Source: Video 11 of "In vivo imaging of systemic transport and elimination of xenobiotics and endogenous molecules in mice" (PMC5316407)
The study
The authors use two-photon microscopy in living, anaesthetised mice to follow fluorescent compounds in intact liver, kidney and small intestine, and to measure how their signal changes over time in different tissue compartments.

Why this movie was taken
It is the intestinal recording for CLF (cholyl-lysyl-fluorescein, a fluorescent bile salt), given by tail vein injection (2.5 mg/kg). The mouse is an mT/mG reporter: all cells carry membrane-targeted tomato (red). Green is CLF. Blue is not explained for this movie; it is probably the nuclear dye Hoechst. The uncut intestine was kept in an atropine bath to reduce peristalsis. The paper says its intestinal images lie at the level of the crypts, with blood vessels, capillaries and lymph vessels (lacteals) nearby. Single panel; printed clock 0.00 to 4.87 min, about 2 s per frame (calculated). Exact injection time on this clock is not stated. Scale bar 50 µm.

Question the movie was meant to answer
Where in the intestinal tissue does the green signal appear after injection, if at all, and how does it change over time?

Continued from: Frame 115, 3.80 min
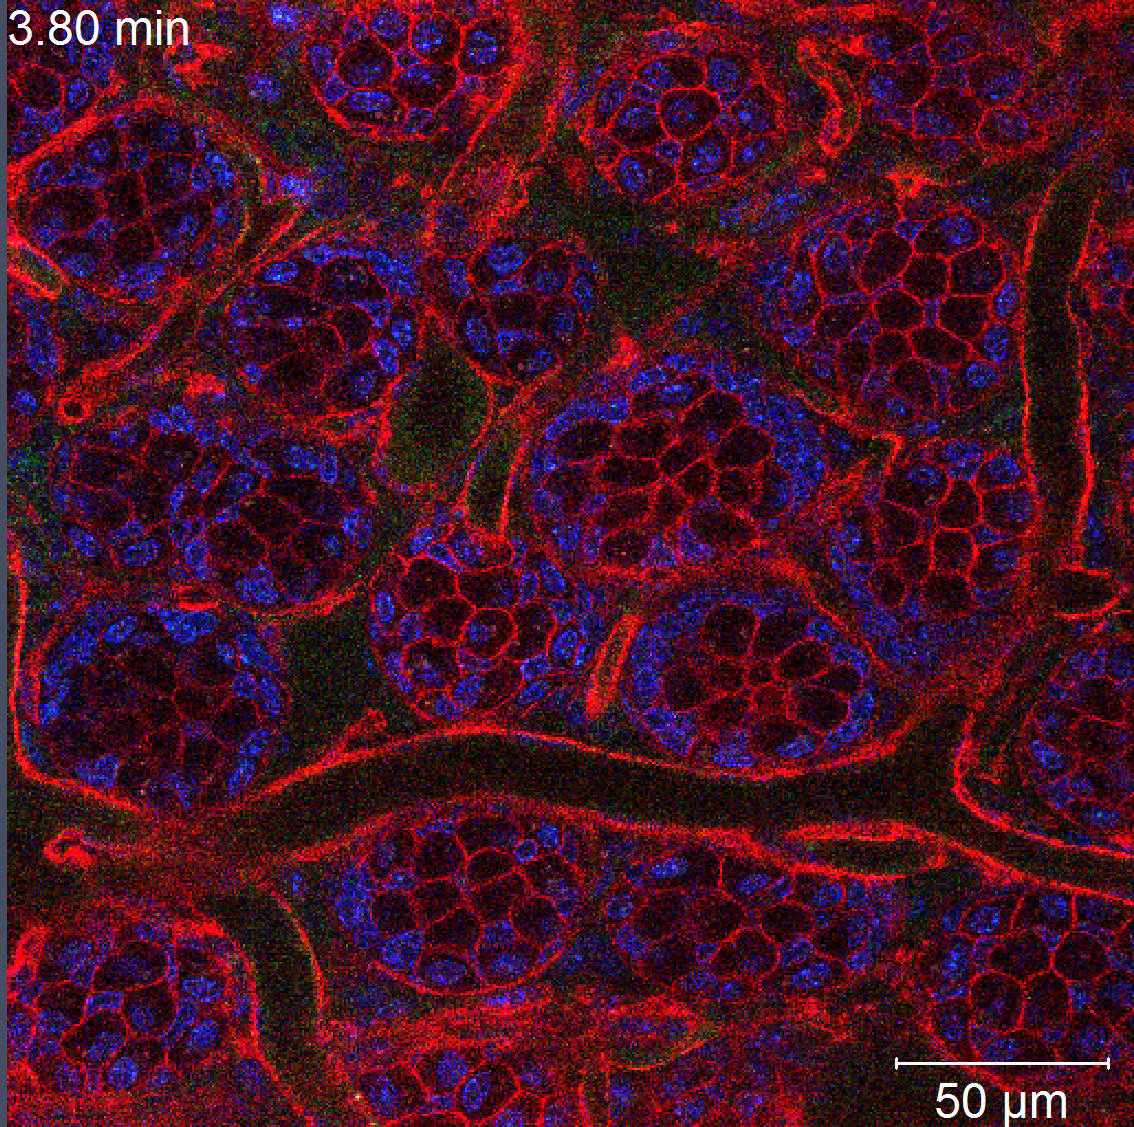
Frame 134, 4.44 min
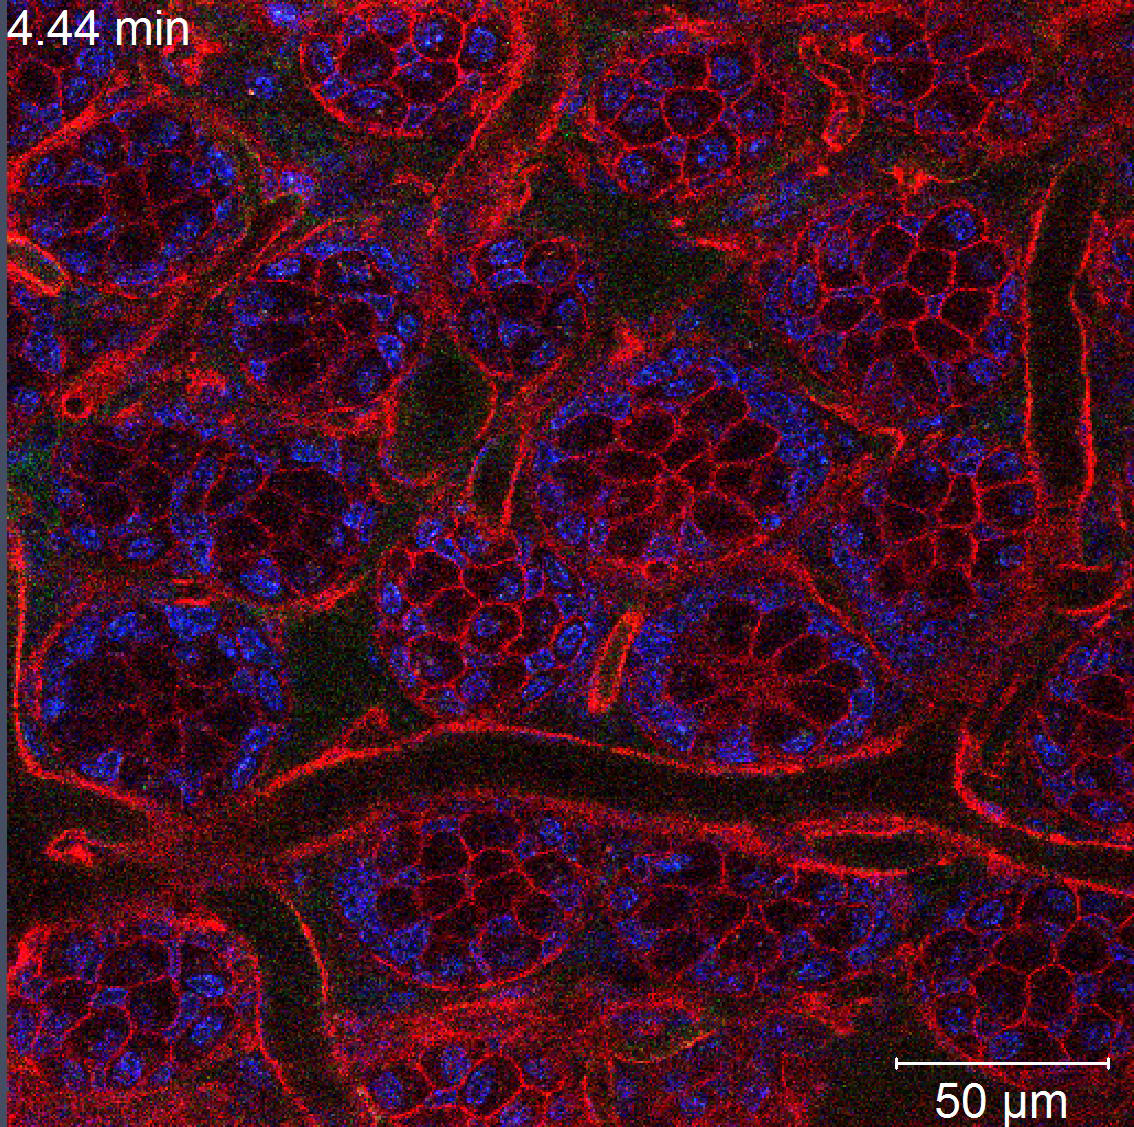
CLF washout from the mucosal blood is in its slow tail, and the tissue has begun to clear as well. The large branching vessel and the edge vessel are down to about 5% of their peak, and the round, probably venular vessel has dimmed further, keeping only a weak rim around its dark core. The thin tube between crypts and another small vessel beside a neighbouring crypt still hold traces, which may reflect slower plasma exchange in small vessels. The large vessels keep their calibre to within about 2 µm, so falling plasma CLF, probably through continuing hepatic extraction, remains the best explanation.

The two interstitial spaces now behave differently. The one farther from the large vessel is losing signal, along with the surrounding lamina propria, which suggests that CLF is returning to the blood or draining away. The one beside the large vessel has stopped rising and holds a plateau about three times that vessel's signal. A lymph vessel still receiving tissue fluid, or a poorly drained cleft, could do this.

Crypt cells and crypt centres gain no clear CLF. The tomato haze at the centre of one rosette comes and goes as the plane shifts, so it probably reflects obliquely cut apical membranes rather than secretion.

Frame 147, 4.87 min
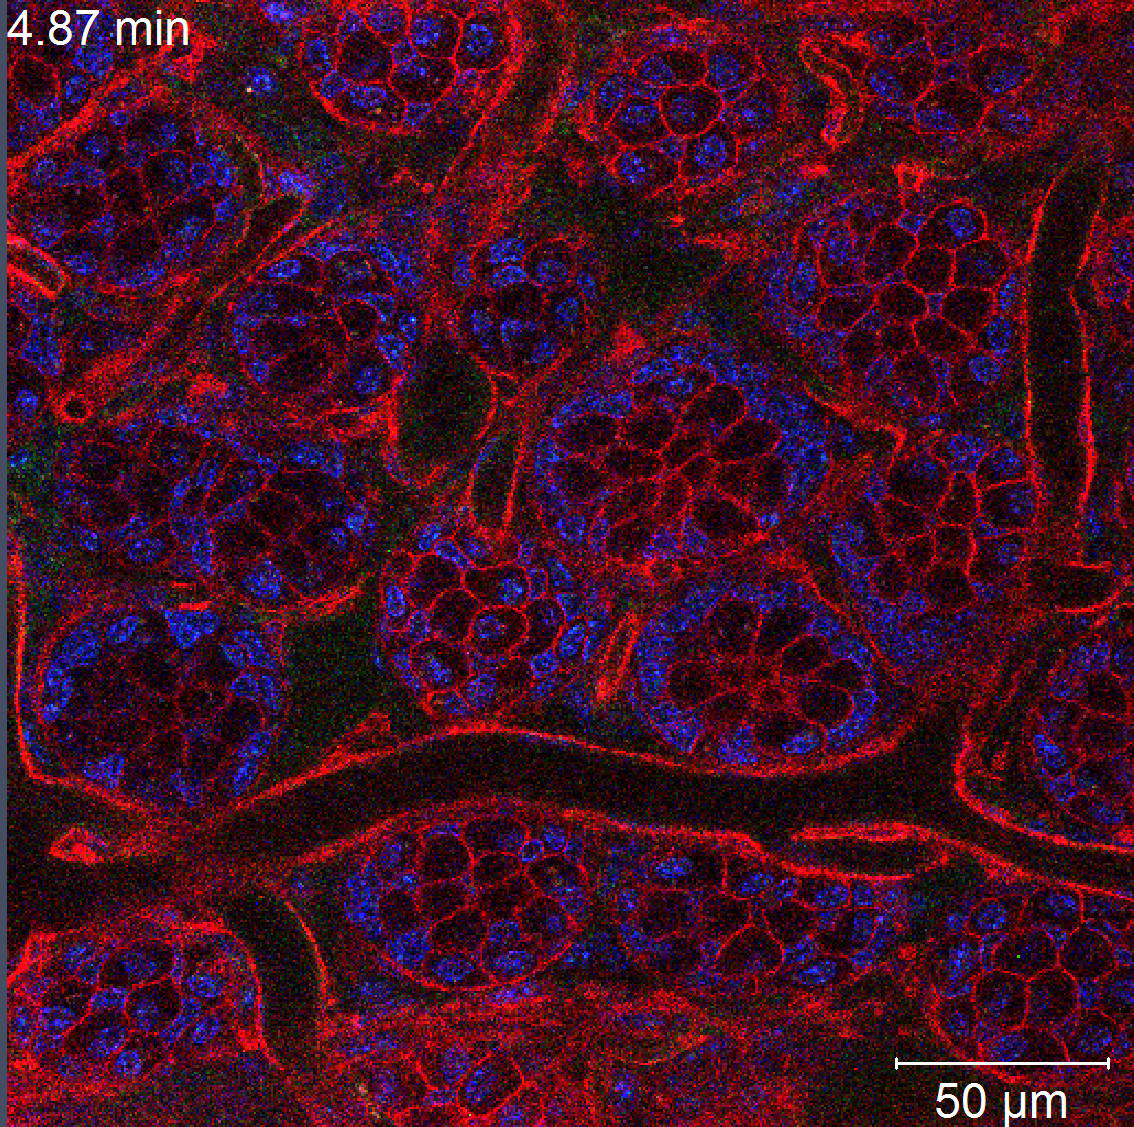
CLF has now almost left the mucosal blood, about 3.5 minutes after it arrived, but a clear residue remains in the tissue. The large branching vessel and the edge vessel keep only about 3–4% of their peak, and the round, probably venular vessel about a tenth. Vessel calibre has changed little. The thin tube between crypts also looks emptier, but its wall is now cut more obliquely, so that loss is not clearly washout.

The interstitial space beside the large vessel still holds its plateau, several times that vessel's signal and now slightly above the round vessel. The farther space and the lamina propria are fading. CLF therefore leaves the tissue more slowly than the plasma, and unevenly, perhaps because some of it is draining through lymph.

Crypt cells and crypt centres never gain clear CLF. At crypt level, then, CLF arrives with the blood, leaks into the tissue around the crypts and begins to clear, while the epithelium shows no detectable uptake. The liver probably removes most of it from blood: in the same study's CLF liver recording, hepatocytes fill as sinusoids empty over a few minutes, and bile canaliculi brighten only later. Biliary CLF may therefore reach the gut lumen only after this recording ends. Even then it should not follow the ileal bile-salt route, because ASBT does not carry CLF (PMC11579514).

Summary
Crypt-level small-intestinal mucosa receives circulating CLF through vessels running between the crypts, loses part of it into the surrounding tissue, and keeps it out of the crypt epithelium. Until 1.30 min the vessel lumens were dark, a pre-arrival baseline. CLF labelled the large branching vessel at 1.33 min, the long edge vessel by 1.37 min, and the round, probably venular vessel brightly at 1.47 min, while the first two were already fading. That order fits a bolus passing from feeding to draining vessels, although flow direction was not resolved. Signal in the large vessels then halved about every minute and ended at 3–4% of its peak, without obvious change in calibre. Mixing, hepatic uptake and loss into tissue probably all contributed; this movie shows only the last. From about 1.5 min the lamina propria near vessels brightened, then tissue farther away, and two interstitial spaces filled from about 1.9 min. Both exceeded the large vessels by 3.4 min. Crypt cells and crypt centres gained no clear CLF.

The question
CLF appears first in blood vessels: dark at 1.27 min, filled between 1.33 and 1.47 min, dimmer at 2.53 min, weak at 3.80 min and nearly empty at 4.87 min. It appears second, and later, in the tissue between crypts. The lamina propria peaks near 3.5 min and then declines. One interstitial space peaks around 3.0–3.8 min; the other, beside the large vessel, rises to a plateau near 4 min and still holds it at the end. These rises are well above noise and occur while plasma fades. Whether the spaces are lymph vessels or clefts is unresolved. Crypt cells and crypt centres show no detectable CLF for about 3.5 minutes after arrival. Villi, the gut lumen and later times were not examined.

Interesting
First, tissue spaces come to outshine the large vessels that supplied them. CLF probably leaks from capillaries and drains slowly, perhaps through lymph. In the same study's dextran recording a similar space between crypts also fills after the vessels. My confidence is high that CLF leaves the blood vessels and low on whether the spaces are lymphatic. Co-imaging a lymphatic marker such as LYVE-1 with the focal plane held fixed would separate lymph vessel from cleft.

Second, the round vessel has a ragged, shifting dark core from its first filling at 1.47 min, when arriving blood was rich in CLF. Red cells streaming in mid-vessel, with plasma near the wall, explain this better than CLF-poor central blood. I am fairly confident. Labelled red cells and fast line scans would test it.

Third, one pair of crypts looks joined at 0.00 min but more clearly separate at 3.80 min, after the plane shifted. This could be a crypt dividing or fusing, or just two closely packed neighbours. My confidence is low. A z-stack would show whether they share a base or neck, and multicolour lineage tracing with repeat imaging would distinguish division from fusion.

